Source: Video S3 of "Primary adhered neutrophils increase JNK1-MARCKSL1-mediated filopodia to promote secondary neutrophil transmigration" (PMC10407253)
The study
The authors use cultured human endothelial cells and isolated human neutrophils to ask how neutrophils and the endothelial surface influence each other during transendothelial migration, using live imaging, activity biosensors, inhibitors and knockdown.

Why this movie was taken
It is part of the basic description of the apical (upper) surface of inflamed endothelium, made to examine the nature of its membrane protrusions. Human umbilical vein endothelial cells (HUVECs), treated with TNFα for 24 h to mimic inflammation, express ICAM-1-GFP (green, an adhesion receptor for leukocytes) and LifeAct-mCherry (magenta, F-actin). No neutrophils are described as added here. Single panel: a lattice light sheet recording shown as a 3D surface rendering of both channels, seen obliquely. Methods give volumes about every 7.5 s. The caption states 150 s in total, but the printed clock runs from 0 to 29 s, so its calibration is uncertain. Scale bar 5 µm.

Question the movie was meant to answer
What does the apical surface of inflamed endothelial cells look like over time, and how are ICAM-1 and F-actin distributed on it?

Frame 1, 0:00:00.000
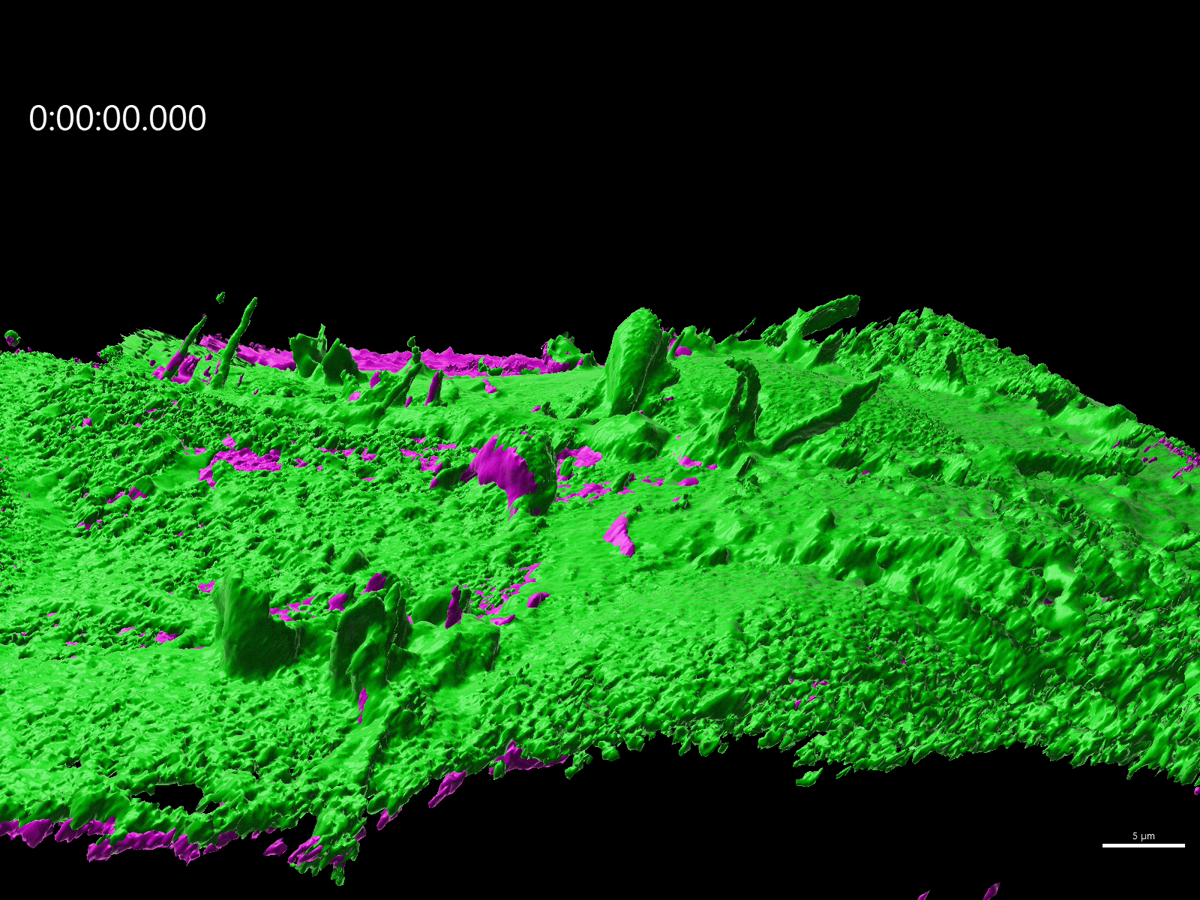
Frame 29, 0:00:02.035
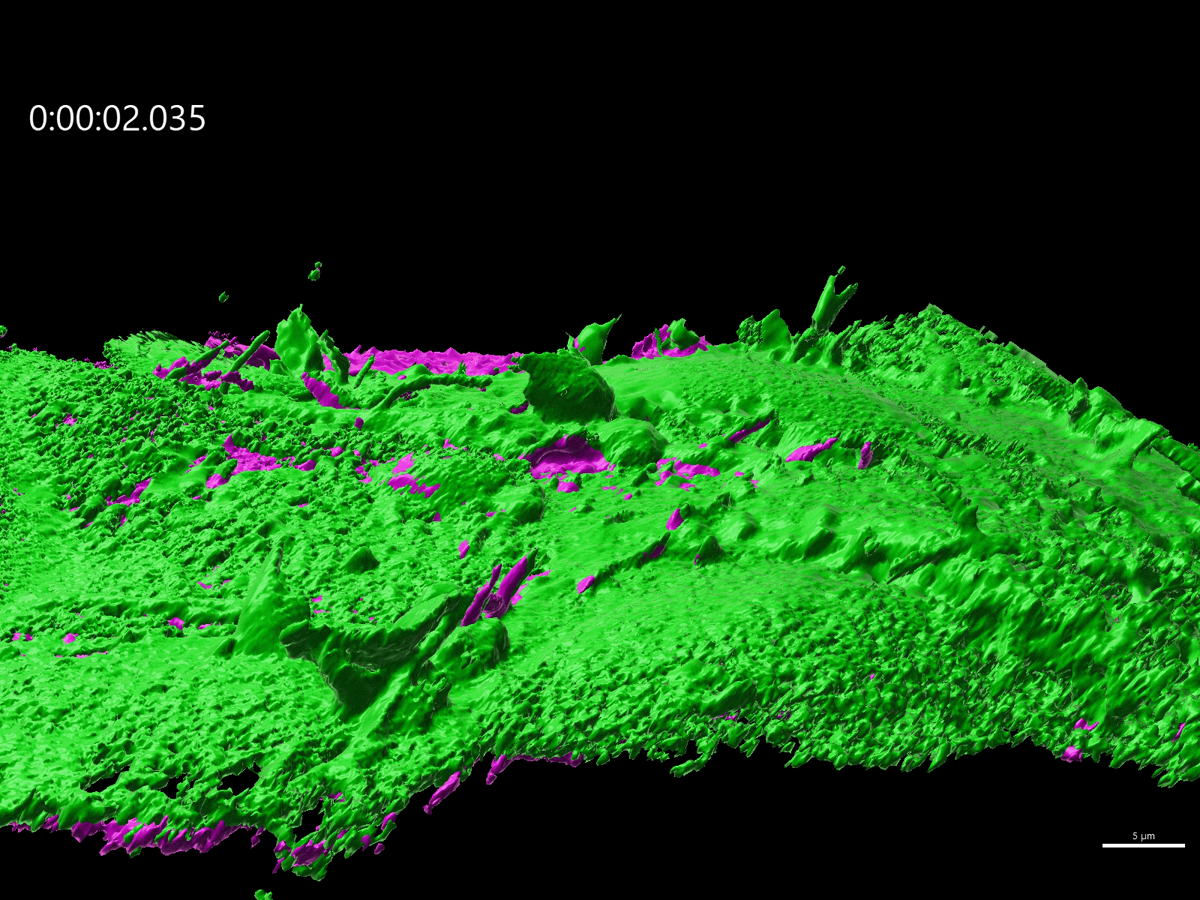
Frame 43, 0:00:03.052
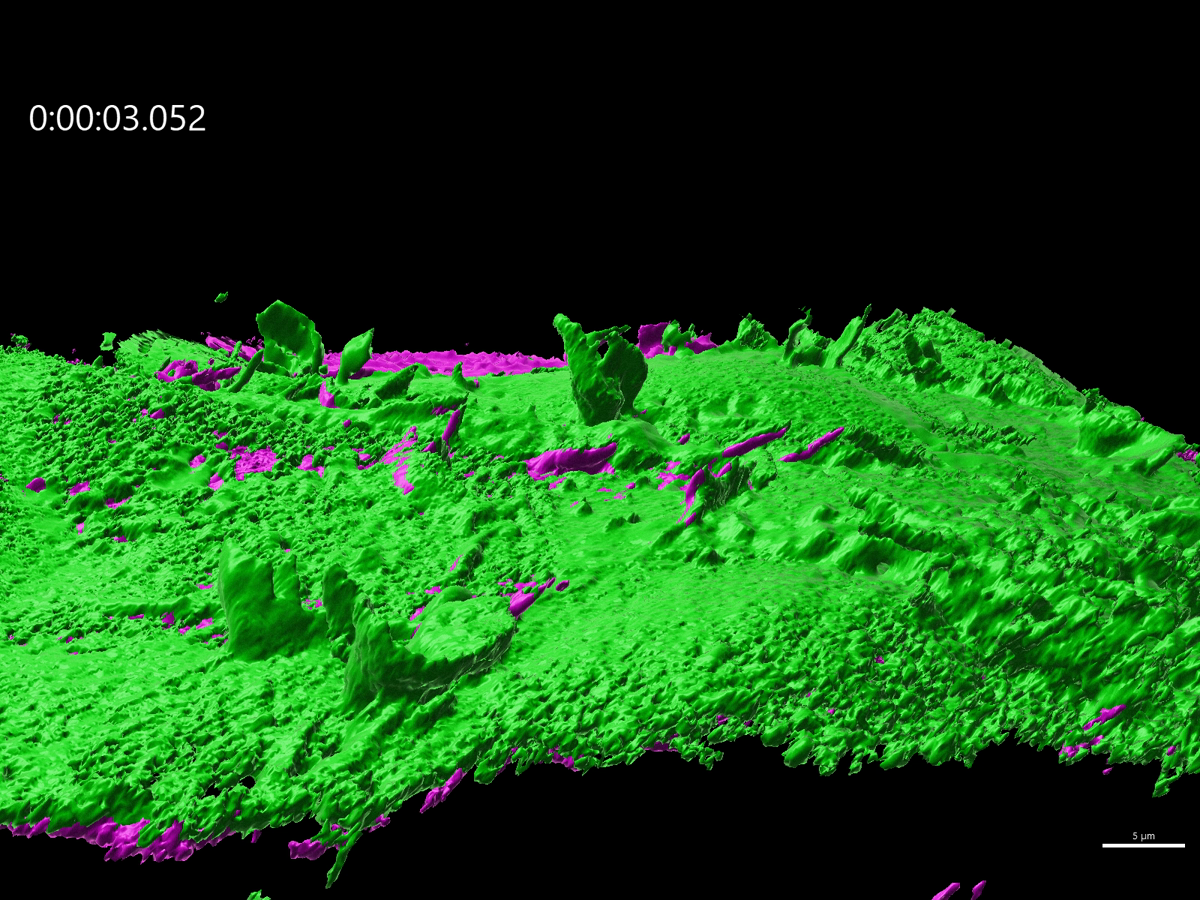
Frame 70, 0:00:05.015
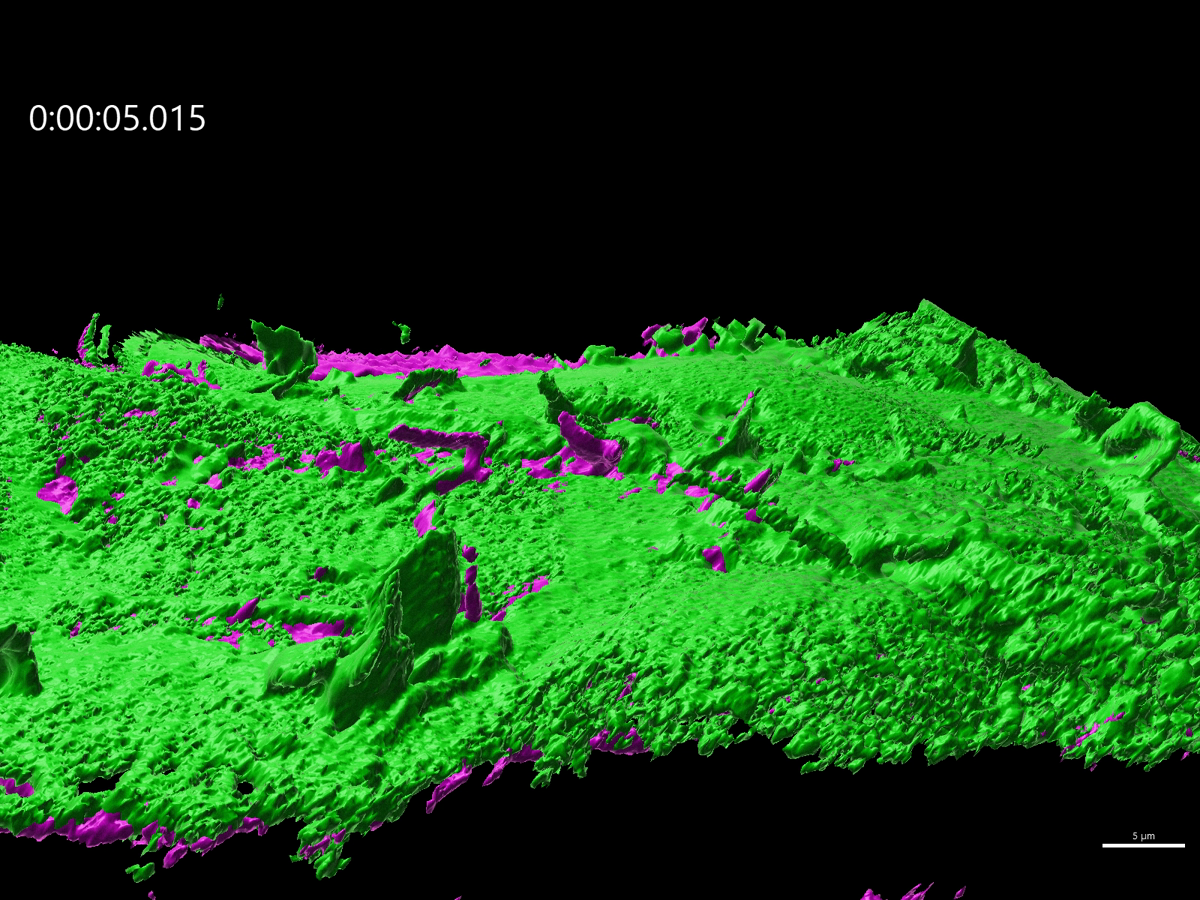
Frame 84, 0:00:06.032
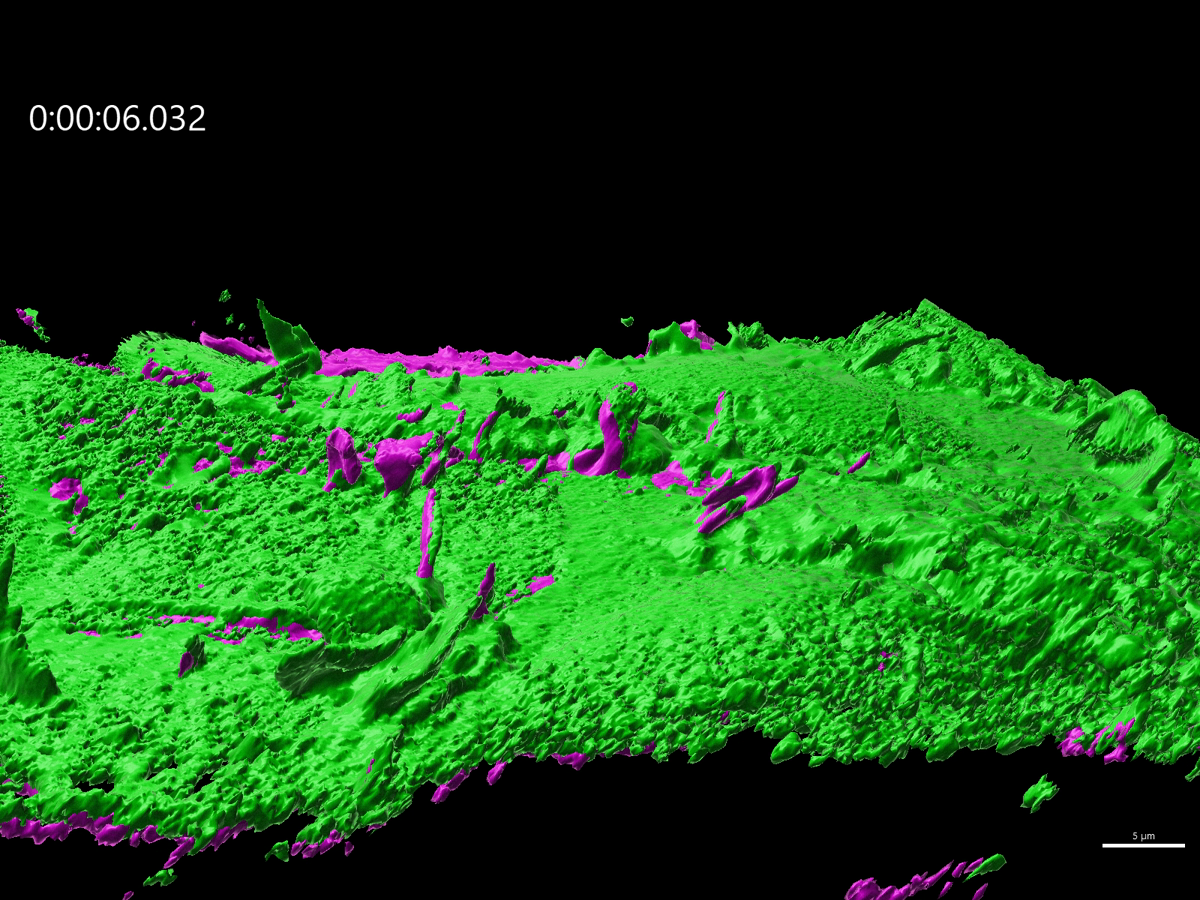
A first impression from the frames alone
A line marked by LifeAct from the start becomes, in steps, the base of the largest ruffle. The notes treat the foreground as one site whose ruffles change from ICAM-1 only to LifeAct-rich. The contact sheets suggest a different reading. A nearly straight line of LifeAct spots, at a change in surface texture, is present from the first volume. It becomes a short strip by frame 84, a rod by frame 194, lobes by frames 235-249, a sheet by frame 289, a trough by frame 304, a long ridge by frames 320-331, and a ruffle more than 20 µm long from frame 343. The early sheets without LifeAct stand mostly beside or in front of this line. The apparent gain of actin may therefore be a switch in which cell, or which edge, is ruffling. The line could be the margin of an overlapping LifeAct-expressing cell, or a cortical actin cable that accumulates nucleators over many volumes. Either way, the site of the largest ruffle would be set long before it rises. That the line is a cell edge is inference, because no junction marker is present.

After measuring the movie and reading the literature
Largest endothelial ruffle rises from a fixed line
In one film of an inflamed blood-vessel cell layer, the single largest membrane ruffle rose at a line already visible in all 20 earlier volumes; the line is a small step in the surface near the edge of the actin layer, and may be a border between cells, which was not tested.

What is missing comes first. No junction label or raw slices exist for this recording, so a cell border cannot be tested here. There is one giant ruffle in one recording, so prediction and cause cannot be tested either. An earlier burst of signal on the same line was not followed by a giant ruffle.

An inflamed endothelial surface throws up short-lived sheets of membrane. The first reader proposed that the largest stood on a line marked by actin from the start. The place holds up. The stepwise build-up does not.

The movie contains 30 volumes and the view is steady. A nearly straight line of LifeAct specks keeps one position in 20 of 20 early volumes and is three to eight times denser than strips 24 px away. It flares in volumes 5-7, fades in 8-12, returns from 13 and is almost gone by 29-30. The giant ruffle, 21-25 µm wide on screen, starts within half a micrometre of it, then shifts forward and later backward by up to about 1.8 µm.

The paper's single-channel versions of the recording add most. With LifeAct alone, the foreground actin layer ends in a rim facing a window crossed by struts in all 30 volumes by eye, and the sheet grows from there. With ICAM-1 alone there is a step, and 28 of 28 small foreground holes lie on the line, though in only 15 of 30 volumes. One measurement is awkward: my rim proxy lies about 45 px below the line, so that the two are one structure is inferred. The magenta specks are partly places where the ICAM-1 surface dips or opens, and are not an amount of actin.

Step, slits and rim suggest a border between cells, at about 55%. A single cell with an actin arc behind a thin lamella remains open at about 30%. A switch from one cell to another is only partly supported: early objects in front of the line are almost free of LifeAct (0.9%, against 27% on or behind it), but late ones reach 30%. Magenta also rises across the view, so threshold or bleaching may contribute.

The source paper calls the protrusions filopodia and, in the passages and figure read, describes no line or window. The nearest known work, from the same laboratory, described asymmetric, actin-rich junctional membrane protrusions in these cells; gap and lamellipodium cycles and regrowing ruffles are also known.

What is left is modest: in one case, the base of a probable junctional ruffle was visible long before it rose.

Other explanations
(1) One cell: the rim is an actin arc where a thick body meets a thin lamella with radial bundles. For: parallel bundles joined by struts; no junction label. Against: slits along the line and unlike early protrusions on the two sides. About 30%.
(2) Rendering: magenta in the merge only means the LifeAct isosurface lies outside the ICAM-1 isosurface or is seen through a slit. For: the merge hides most of the LifeAct sheet; straight texture seams elsewhere look like rendering seams; slits depend on the threshold. Against: step, rim and ruffle each appear in a single-channel movie. Likely true of individual spots; about 15% as the whole account of the line.
(3) Threshold drift or GFP bleaching exposing LifeAct. For: magenta rises over the whole view (2.6% to about 4-7%) and at the back edge (22% to 39%). Against: in the LifeAct-only movie the ruffle is new geometry; the bottom edge does not rise (rho -0.17). It probably contributes to the colour change and bears on the 'gain of actin', not on the site.
(4) Channel offset: magenta lies lower on mixed protrusions (median 6.7 px, 213 of 299) with no sideways bias. A small offset along the view's vertical is therefore not excluded; it is too small to make whole early sheets LifeAct-free.

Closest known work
Nearest: PMC8437435 (passages opened), same laboratory: lattice light sheet of HUVECs shows apical, asymmetric junctional membrane protrusions (one cell protrudes, its neighbour does not), F-actin-rich, dependent on Rac1 and Arp2/3, fluctuating more in volume after TNFα. Same: cells, method, TNFα, probably the structure. Left as new: only that in one case the base was visible as a line for 20 volumes beforehand, with ICAM-1 slits and a LifeAct rim nearby. PMC12454053 (passages opened): TNFα causes cycles of gaps and junction-associated lamellipodia in HUVECs; slits followed by a sheet fit this. PMC8042924 (passages opened): Rac1-driven sheet ruffles lift off lamellipodia and regrow from collapsed ruffles, in other cells with optogenetics. PMC6119192 (abstract opening only): oscillating junction-based lamellipodia. PMC4701507 (abstract opening only): TNFα alone induces apical protrusions. PMC10407253: the source, opened.

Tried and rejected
Drift or camera change: outline stable. Texture alone as cell marker: rejected, some borders look like rendering seams. Early line coverage against late ruffle position along x: rho 0.69 in 20-px bins, not used as prediction because neighbouring bins are not independent and both peak mid-field. Merged magenta as amount of actin: rejected, the LifeAct-only movie shows a nearly continuous sheet hidden by ICAM-1. Stepwise growth: rejected, burst and fall in volumes 5-12. Clean LifeAct-free cell in front: weakened by late LifeAct sheets there. Sideways channel offset: not found. LifeAct-only segmentation in volumes 21-23 picked up rim shading or single pieces, so its sizes are used only for 25-28. First scale-bar script failed, repeated in a check.

